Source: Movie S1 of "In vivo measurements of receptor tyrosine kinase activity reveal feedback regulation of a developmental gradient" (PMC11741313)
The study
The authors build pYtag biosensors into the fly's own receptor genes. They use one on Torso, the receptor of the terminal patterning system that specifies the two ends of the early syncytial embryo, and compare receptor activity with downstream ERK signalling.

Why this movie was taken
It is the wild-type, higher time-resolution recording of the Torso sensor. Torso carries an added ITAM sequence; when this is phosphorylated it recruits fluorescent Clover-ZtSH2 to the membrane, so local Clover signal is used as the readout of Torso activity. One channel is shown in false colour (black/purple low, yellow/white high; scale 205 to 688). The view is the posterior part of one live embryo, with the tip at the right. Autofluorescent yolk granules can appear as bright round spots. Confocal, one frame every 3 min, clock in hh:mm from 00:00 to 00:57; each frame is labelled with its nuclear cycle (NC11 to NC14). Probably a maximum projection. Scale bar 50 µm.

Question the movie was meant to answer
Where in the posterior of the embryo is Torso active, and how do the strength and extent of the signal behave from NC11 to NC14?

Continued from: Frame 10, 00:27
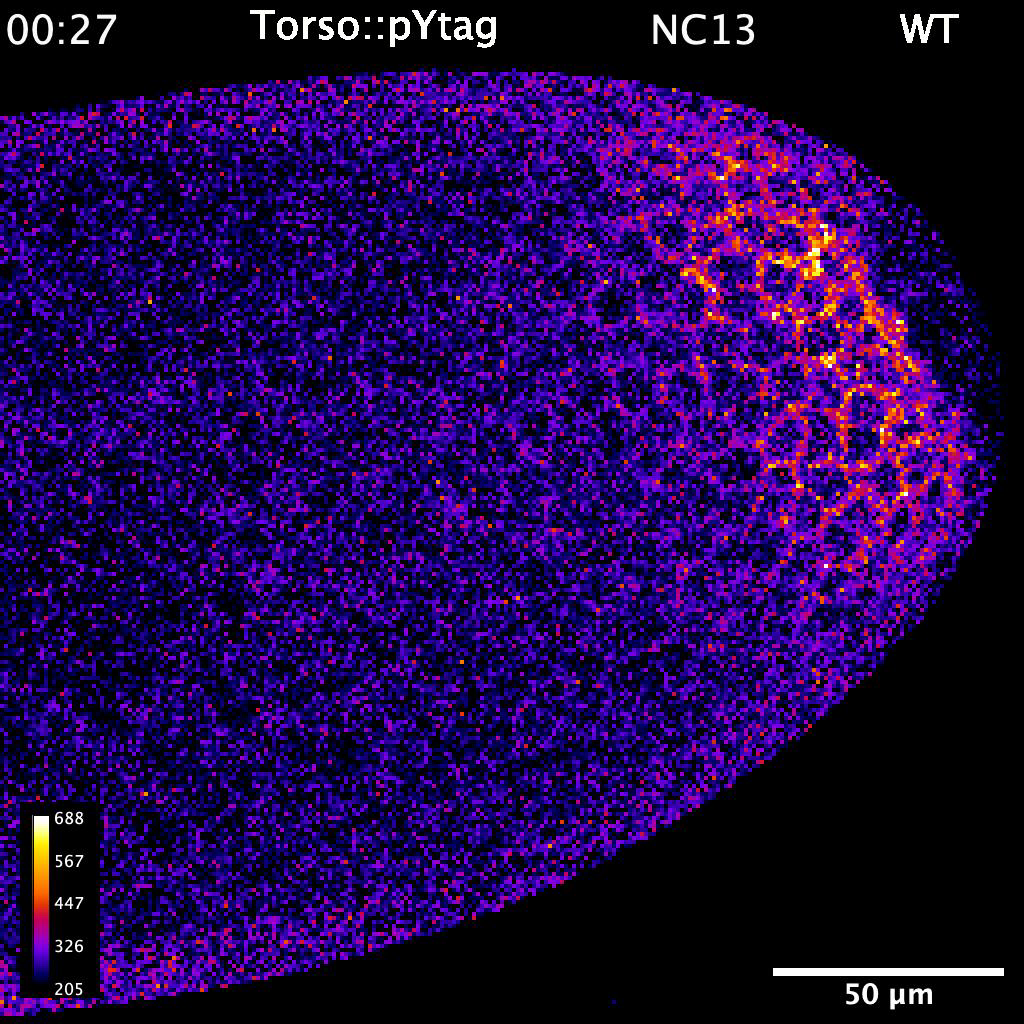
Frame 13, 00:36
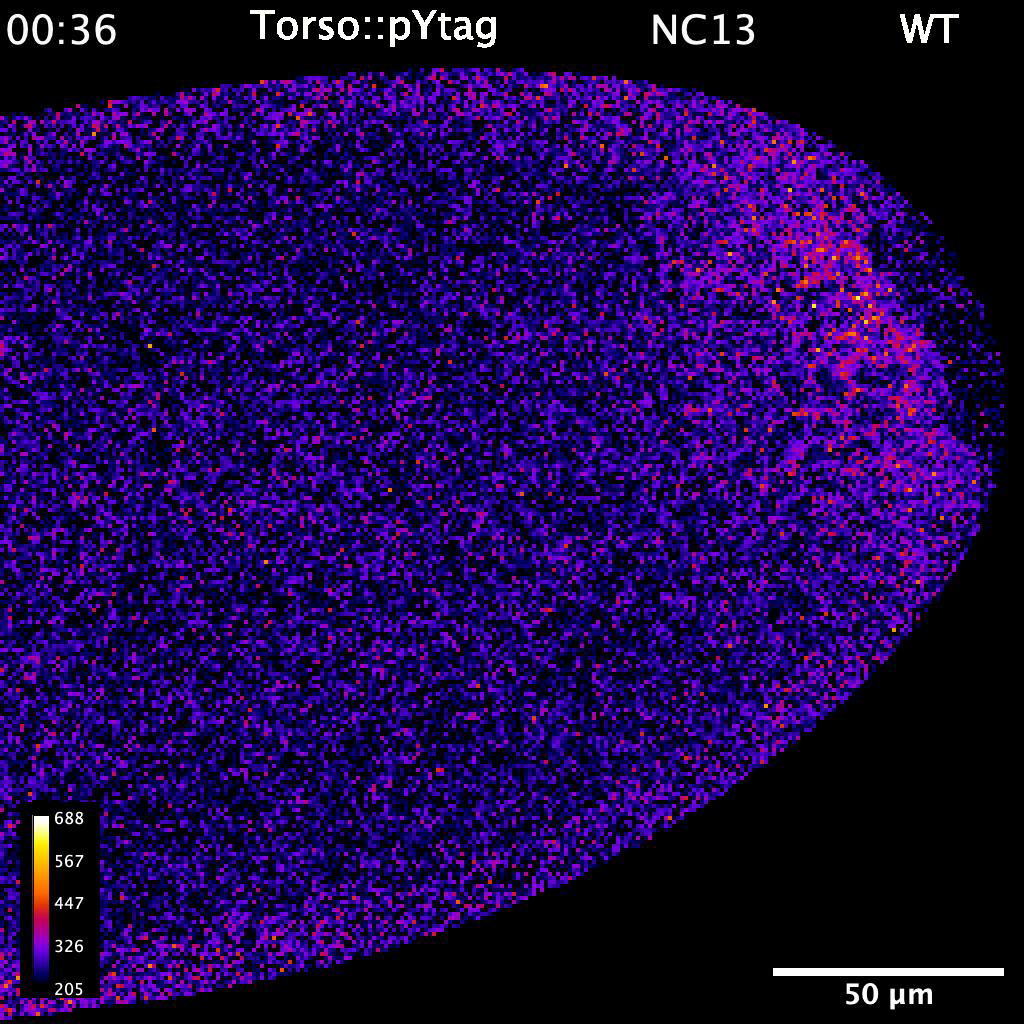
The embryo is probably finishing another round of furrow building and withdrawal in NC13, with Torso still active near the pole but reporting more weakly. At 00:30, Clover still marks strong boundaries near the tip, and very faint outlines are detectable around and beyond 100 µm. Both last until 00:33 in the same places while the whole mesh dims, and by 00:36 it has dissolved into a diffuse band with a few fragments. Detectable signal is lost from the edge of the active zone toward the pole, as expected if low activity is the first to sink below detection; the underlying gradient keeps nearly the same shape.

Membrane unstacking explains the lost outlines, as in NC11 and NC12, but this cap is clearly dimmer than at the earlier low points: its peak stands about half as far above background as at 00:12, and not much more than half as far as at 00:21. Torso phosphorylation may therefore be falling too, perhaps through receptor removal or scarcer ligand. Away from the pole, the haze has hardly changed since 00:30, so most of the Clover lost from the cap has not reappeared as a visible excess there. Recovery in the next cycle would favour membrane geometry over a lasting decline.

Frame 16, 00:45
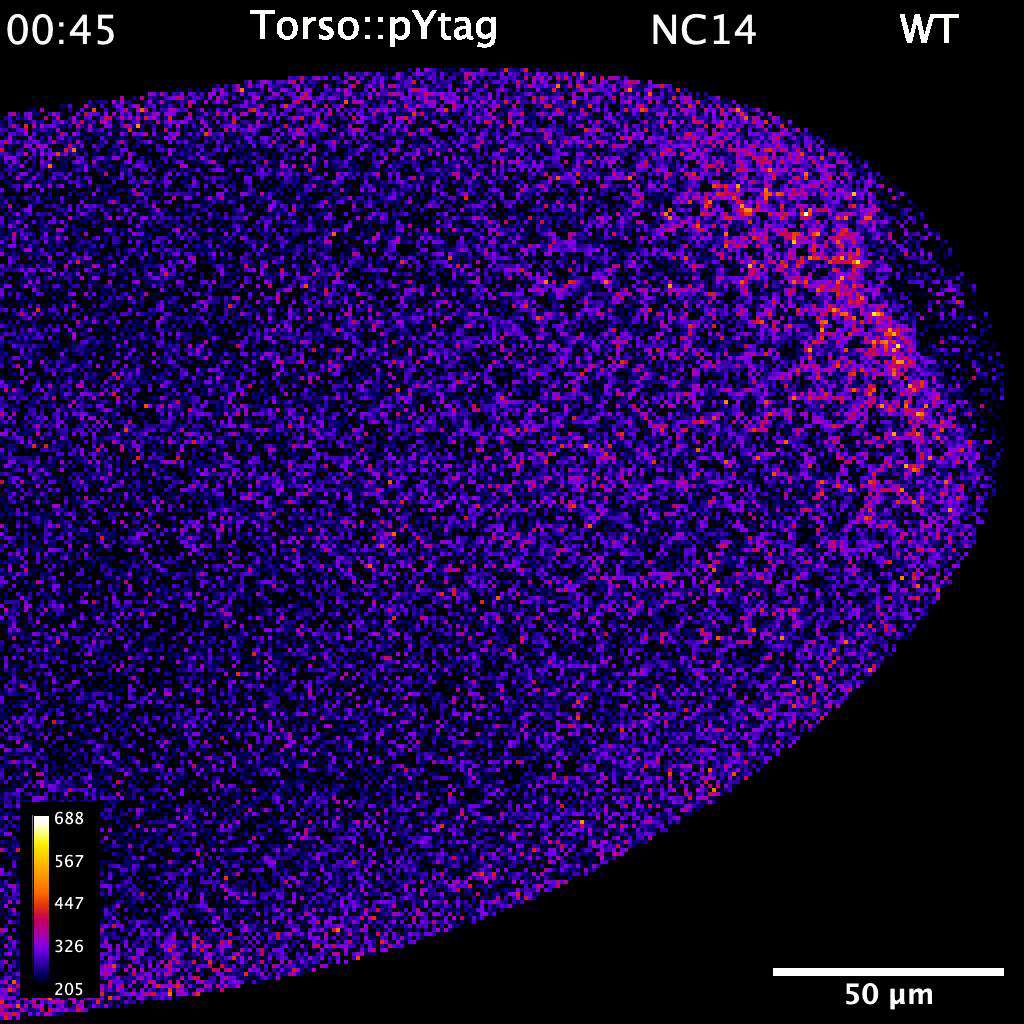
The embryo leaves its last syncytial division and starts NC14, outlining its nuclei again with membrane that carries active Torso. At 00:39 Clover falls further and keeps only a narrow diffuse band near the pole. It begins to rise by 00:42, along the border with the dim tip and on the flank. By 00:45 a fine, incomplete mesh appears, with dim centres about 6 to 8 µm apart, as expected after another doubling of nuclei. In other work these NC14 boundaries are not withdrawn but deepen to form cells; that is not yet visible here.

This recovery supports membrane geometry as one cause of the 00:36 dimming. It is only partial, though: the lines are weaker than early in NC13, so fewer phosphorylated receptors remain likely, perhaps as ligand runs down or receptors are removed. The strong signal still lies mostly within 75 µm of the tip, while faint mesh and haze reach about 110 µm. That is probably low Torso activity, or returning cytoplasm carrying unbound reporter, rather than a wider ligand zone.

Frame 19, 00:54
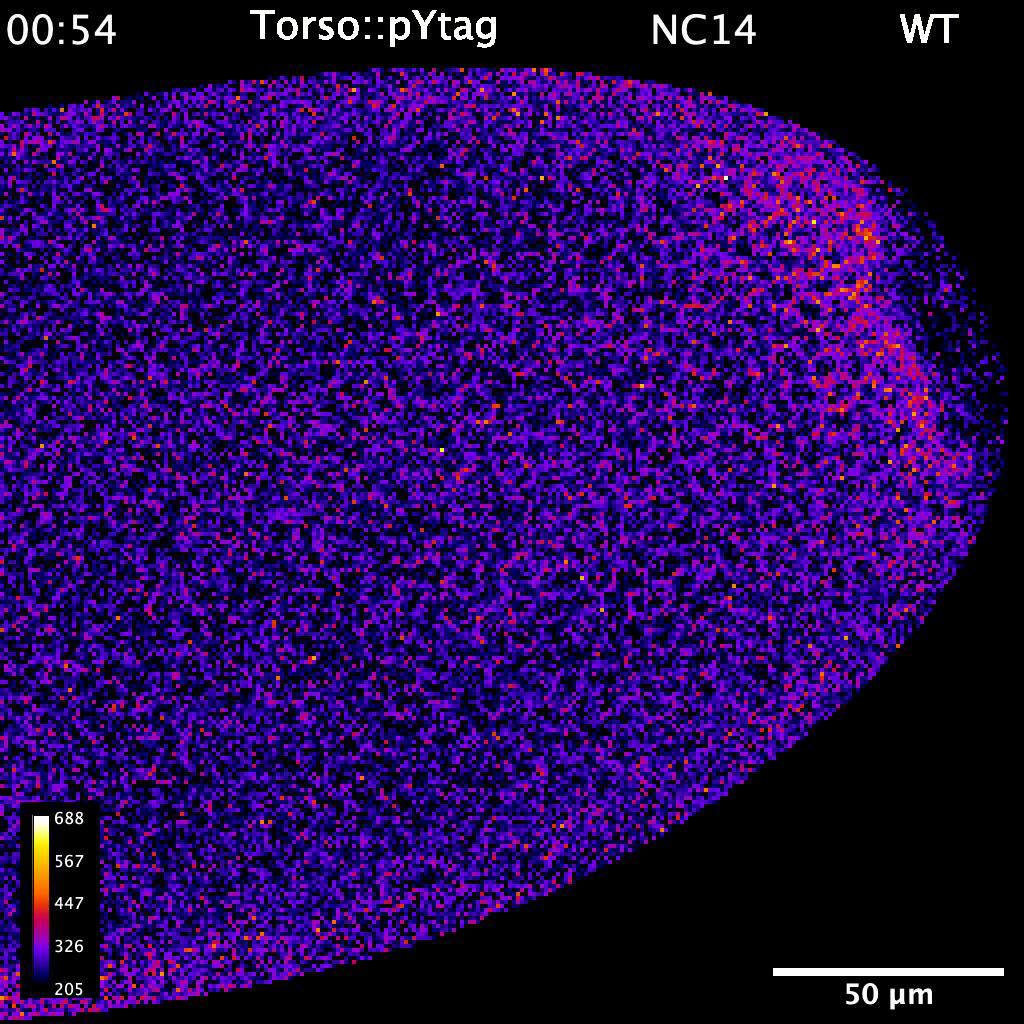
The embryo settles into NC14, and Torso stays active near the pole while its signal stands out less and less. The cap's average Clover barely changes from 00:48 to 00:54, but its brightest lines weaken and the background rises, so the excess over the middle of the embryo falls by nearly a fifth. The strong signal still lies mostly within about 65 to 70 µm of the tip; the zone narrows by at most a few micrometres. The fine mesh stays in place from frame to frame, as expected if nuclei have stopped dividing and their boundaries persist, which in other work is when furrows deepen into cells. Membrane withdrawal therefore explains the fading less well than in earlier cycles. Fewer phosphorylated receptors are more likely, perhaps through ligand depletion or receptor removal.

Meanwhile, a haze spreads evenly across the middle of the embryo and levels off by about 00:51. It resolves into a faint, stationary mesh with dim centres spaced as finely as those in the cap. It is only weakly graded from the pole, so it is probably unbound ZtSH2 in cytoplasm around the nuclei, perhaps with weak basal binding at the new membranes, rather than ligand-driven Torso activation. Mesh alone is thus not proof of active Torso in NC14; the added brightness near the pole is.

The border with the dim tip moves by only about 1 to 2 µm.

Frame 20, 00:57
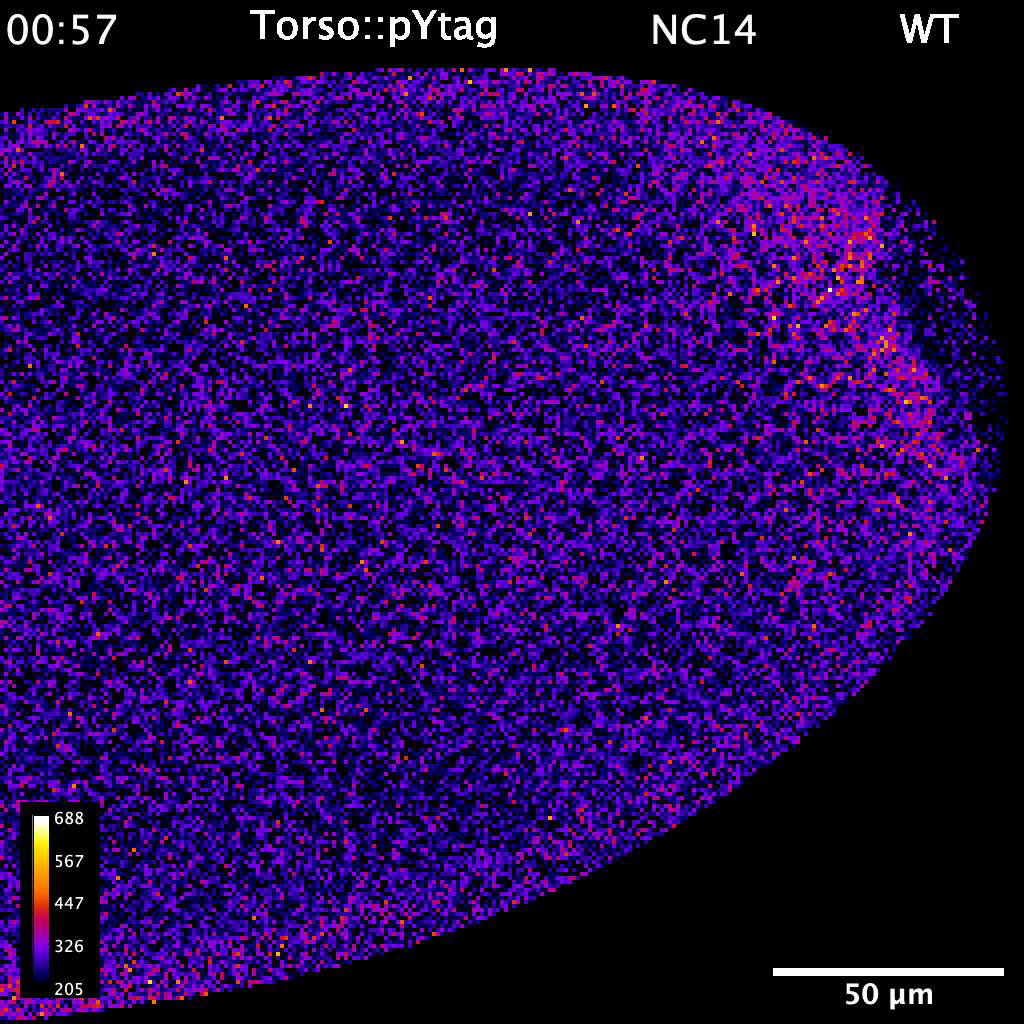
Torso remains active near the posterior pole into NC14, but its signal drops again in these last three minutes. Clover is still highest beside the dim tip, with most of the strong signal within about 60 to 65 µm of it. The cap's excess over the middle of the embryo falls by nearly another fifth while the haze there holds steady, so this dip belongs to the cap, although one final frame cannot show whether it lasts. The fine mesh is weak but keeps its place, in the cap and across the middle of the embryo, with no sign of furrow withdrawal or division. Loss of phosphorylated receptors is therefore likelier than membrane unfolding. The even mid-embryo mesh still fits unbound ZtSH2 around the nuclei better than new receptor activation.

Across the movie, the active zone stays polar and graded, as expected for localised ligand supply. It repeatedly brightens and dims as membrane folds and unfolds, but the recovery shrinks: brightest outlines match in NC11 and NC12, then reach about three quarters of that in NC13 and half in NC14. Receptor phosphorylation is probably declining, and the decline begins by NC13. Ligand depletion, receptor removal and dephosphorylation remain possible causes. Photobleaching could contribute, though the rising haze argues against uniform bleaching as the whole explanation.

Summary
The early embryo is a syncytium whose posterior end is specified from outside its membrane. In other work, Torso and its ligand Trunk are made throughout, but Torso-like confines activation to the poles (PMC4640135); bound Torso then drives ERK signalling. Here, active Torso recruits Clover-ZtSH2. In NC11 (00:00–00:03), Clover forms a graded posterior cap. At 00:06, it marks a polygonal mesh, probably furrows between nuclei, which breaks up by 00:12. The mesh returns in NC12 (00:15–00:18) and fragments by 00:21, then again, weaker, in NC13 (00:27–00:33), dissolving by 00:36. Its polygons shrink from about 15–20 to 9–12 µm, as expected when dividing nuclei share the same surface. Torso therefore appears to stay active while its membrane is repeatedly folded and unfolded. NC14 brings a finer, still weaker mesh that stays in place while its signal fades by 00:57 beside the dim tip. Meanwhile, an even haze with a faint mesh of its own rises across the middle of the embryo, probably unbound reporter around the nuclei.

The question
Torso is active in a graded posterior cap. On the stronger flank, Clover falls to half its peak about 85–90 µm from the tip in early NC11 (00:00–00:06), 75–80 in NC12, about 70 in NC13 and 62 by 00:57; along the middle of the cap the distance roughly halves, from about 74 to 35 µm. Faint outlines reach about 120 µm at 00:06 and 00:15. Signal dips late in each syncytial cycle (00:12, 00:21, 00:36–00:39) and recovers in the next, but peaks above background fall to about three quarters of the NC11–NC12 level in NC13 and half in NC14. The movie answers the location clearly. It answers strength and extent only partly: membrane folding, haze and possible bleaching affect Clover, and no membrane or nuclear marker separates them from receptor phosphorylation. This is one embryo.

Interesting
1. The decline may depend on downstream signalling. In the companion *ksr* RNAi embryo (Movie S2), imaged at the same interval and shown on the same scale, peak Clover in NC14 is as high as in NC11, so bleaching alone is an unlikely cause of the wild-type fall if imaging settings matched. Ksr–ERK signalling might therefore feed back to reduce Torso activity. Confidence is moderate to low, with one embryo each. Test: quantify many embryos of each genotype with a membrane marker and tagged total Torso.

2. The tip stays dim, although ligand should be plentiful there. Pole cells may lack active Torso; in other work, Germ cell-less promotes Torso degradation there (PMC13390627). But the tip is dimmer even than inactive mid-embryo, so curvature out of the imaged volume may suffice, and the *ksr* RNAi embryo shows no such wide dim margin, which could be orientation. Confidence is low. Test: image deeper with a pole-cell marker, in wild type and *gcl* mutants.

3. Clover dips in step with furrow loss. Geometry probably dominates, but mitosis might also reduce phosphorylation. I am fairly confident of the rhythm, not its cause. Test: divide Clover by a membrane marker and by tagged total Torso, with a histone marker to time mitosis.

4. Activity is lopsided: one flank reaches farther throughout. This could reflect uneven ligand supply, or only a tilted embryo. Confidence is low. Test: image many embryos of known dorsoventral orientation by light-sheet and map Torso-like alongside Clover.

